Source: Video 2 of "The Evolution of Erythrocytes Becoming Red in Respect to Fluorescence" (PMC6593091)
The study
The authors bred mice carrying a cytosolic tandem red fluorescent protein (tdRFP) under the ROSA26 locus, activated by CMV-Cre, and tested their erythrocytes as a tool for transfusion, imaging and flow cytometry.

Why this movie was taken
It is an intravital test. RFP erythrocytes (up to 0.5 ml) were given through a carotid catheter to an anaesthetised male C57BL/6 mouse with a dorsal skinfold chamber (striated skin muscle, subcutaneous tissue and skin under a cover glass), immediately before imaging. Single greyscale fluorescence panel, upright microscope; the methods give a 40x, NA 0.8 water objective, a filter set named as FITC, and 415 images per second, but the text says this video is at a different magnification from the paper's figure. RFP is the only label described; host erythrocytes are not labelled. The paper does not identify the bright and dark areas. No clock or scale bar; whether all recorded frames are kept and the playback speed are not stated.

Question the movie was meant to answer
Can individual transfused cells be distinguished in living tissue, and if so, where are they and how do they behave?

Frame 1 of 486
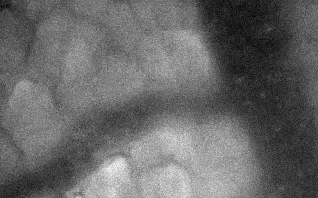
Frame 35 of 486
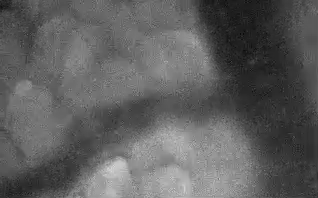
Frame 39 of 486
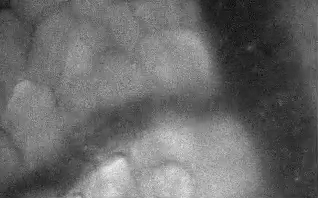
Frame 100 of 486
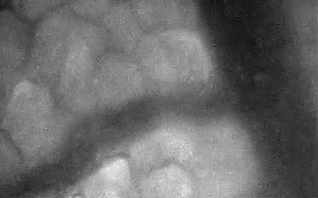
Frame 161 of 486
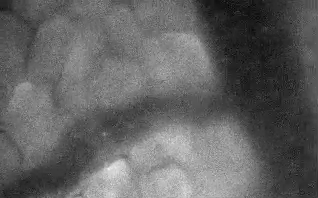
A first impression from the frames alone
Far fewer labelled cells are visible than the stated dose could supply. Seen: any one frame shows only a few to perhaps a dozen specks in a wide lumen that should hold thousands of erythrocytes. Known: a mouse holds roughly 1.5-2 ml of blood, so up to 0.5 ml of well-packed donor cells would label a large minority of the circulating erythrocytes. The sparse specks were first read as a small labelled fraction, but that fraction is not given. Inference, as rival explanations: the suspension was dilute or the dose small; donor cells had not yet mixed; haemoglobin and the FITC-type filter hide all but the shallowest cells; or the specks are only an unusually bright subset. In the last two cases the movie would track a biased sample.

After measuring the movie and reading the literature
Few transfused cells visible; dose never actually stated
Only a handful of glowing cells can be picked out in these blood vessels at any moment, but the amount of labelled blood given is not really known and faint or deep cells would be missed, so this is not a demonstrated contradiction with the dose.

The deciding measurements, a labelled fraction from drawn blood, a matched filter and an untransfused control, are not available, so the cause is untested. What can be asked is whether too few transfused cells are seen for the dose.

The count is right for this one movie. In the wide vessel and its branch, about four and two and a half specks per frame stand out after noise subtraction over 485 frames, or six and three at a looser threshold. They are real: 14.8% of 3,636 and 29.1% of 2,506 detections link forward along the flow, against 3-5% in controls. Most do not link at one mean velocity. Two objects are brighter and wider than the rest.

If one pixel is about one micrometre, an inference, the lumens hold about 7,800 and 2,000 erythrocytes, so detections are roughly 0.05-0.13% of them, or 0.3-0.4% of an assumed 10 um layer.

The conflict with the dose is weak. The paper gives 'up to 0.5 ml' without a concentration, and the 2017 methods carry nearly the same sentence and filter for other labelled cells. The only measured fraction, 6.3%, comes from a different 200 ul transfusion. That value would put about 38-78 labelled cells in the layer, which speaks for dilution or strong sensitivity loss.

Nor is the count a census. Test spots at half the usual speck brightness are recovered less than half the time. With detections masked, lumen texture still travels with the blood, more than simulated sparse specks alone would give. Its nature is mixed: in the wide vessel the third moment is positive, in 4 of 4 and 3 of 4 blocks above the backward control, as faint labelled cells would give, but below bright-only simulations; in the branch it is not positive (3 of 8 and 5 of 8 blocks), as dark unlabelled cells or masking side-lobes would give. Haemoglobin absorption, about 25 um round trip by textbook coefficients, and a poorly matched filter could hide deep cells, but absorption alone cannot hide shallow ones.

My reading is that a probably small, unmeasured labelled fraction and limited detection together make the sparse picture. The two bright objects may be donor nucleated cells; this is inference.

Sparse labelling is ordinary: retinal work used 0.1-1.8%. The other movie cannot test repetition. What remains is a caution: measure the labelled fraction and detection depth before treating such trajectories as a fair sample.

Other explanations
(a) Truly low labelled fraction (<1%) as leading cause, about 40%. For: single cells are separable; detected density about 0.3-0.4% of an assumed layer. Against: no dose data; a separate 200 ul mixed transfusion gave 6.3% RFP cells; sub-threshold moving texture, with positive sign in the wide vessel. (b) Haemoglobin, defocus and poorly matched filter hide most labelled cells, about 40%. For: detection limit, texture, filter text, wide-vessel sign. Against: branch sign, and wide-vessel value below bright-only simulation; host-cell contrast and mask side-lobes can also make texture. (c) Ordinary specks are an unusually bright subset (reticulocytes, leukocytes), about 12%. Against: homozygous donors reported 100% red with homogeneous erythrocytes. For the 2 bright round objects only, donor nucleated cells are plausible: tdRFP in all organs, nucleated precursors brighter, no leukocyte removal described; untested. (d) Incomplete mixing, about 5%: specks present from the start, weak rise confounded by noise. (e) Noise or compression, below 3%: negative-peak, backward and lag controls. (f) Host autofluorescence rather than RFP, about 7%: no untransfused control. These overlap.

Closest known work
PMC4465795 (opened at passages), nearest: rat retina, DiD-labelled reinjected red cells, labelled ratio 0.1-1.8%, checked in drawn blood, lower ratios used for large vessels. Same: sparse labelled cells in large vessels. Differs: fraction measured, confocal line scans, dye, rat. PMC5723316 (opened at passages): same chamber, 40x NA 0.8, FITC filter and 'up to 0.5 mL of stained RBCs', but Fluo-4 cells; no labelled fraction in the passages read. PMC3074458 (opened at passages): labelled-erythrocyte velocities in mouse pial vessels; no fraction in the passages read. PMC6593091 is the source, read in full. What is left as new: only a per-frame count, detection limit and moving sub-threshold texture for this one tdRFP movie. No paper found comparing seen with expected density for tdRFP erythrocytes, judged from titles and abstracts.

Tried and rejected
Rising count as donor cells arrive: tracks image noise, not claimed. Hidden cell number from moments: tens to thousands with sign changes, not used. Simulated populations: no setting matched every statistic. The first single-window reading that faint labelled cells are disfavoured everywhere was narrowed after the block test showed the opposite sign in the wide vessel. Dark-cell tracking: 2.3-3.4% forward against 1.2-2.5% in nulls, no clear movement. Lumen brightness drift: flat. Absolute fraction: depends on unknown pixel size.

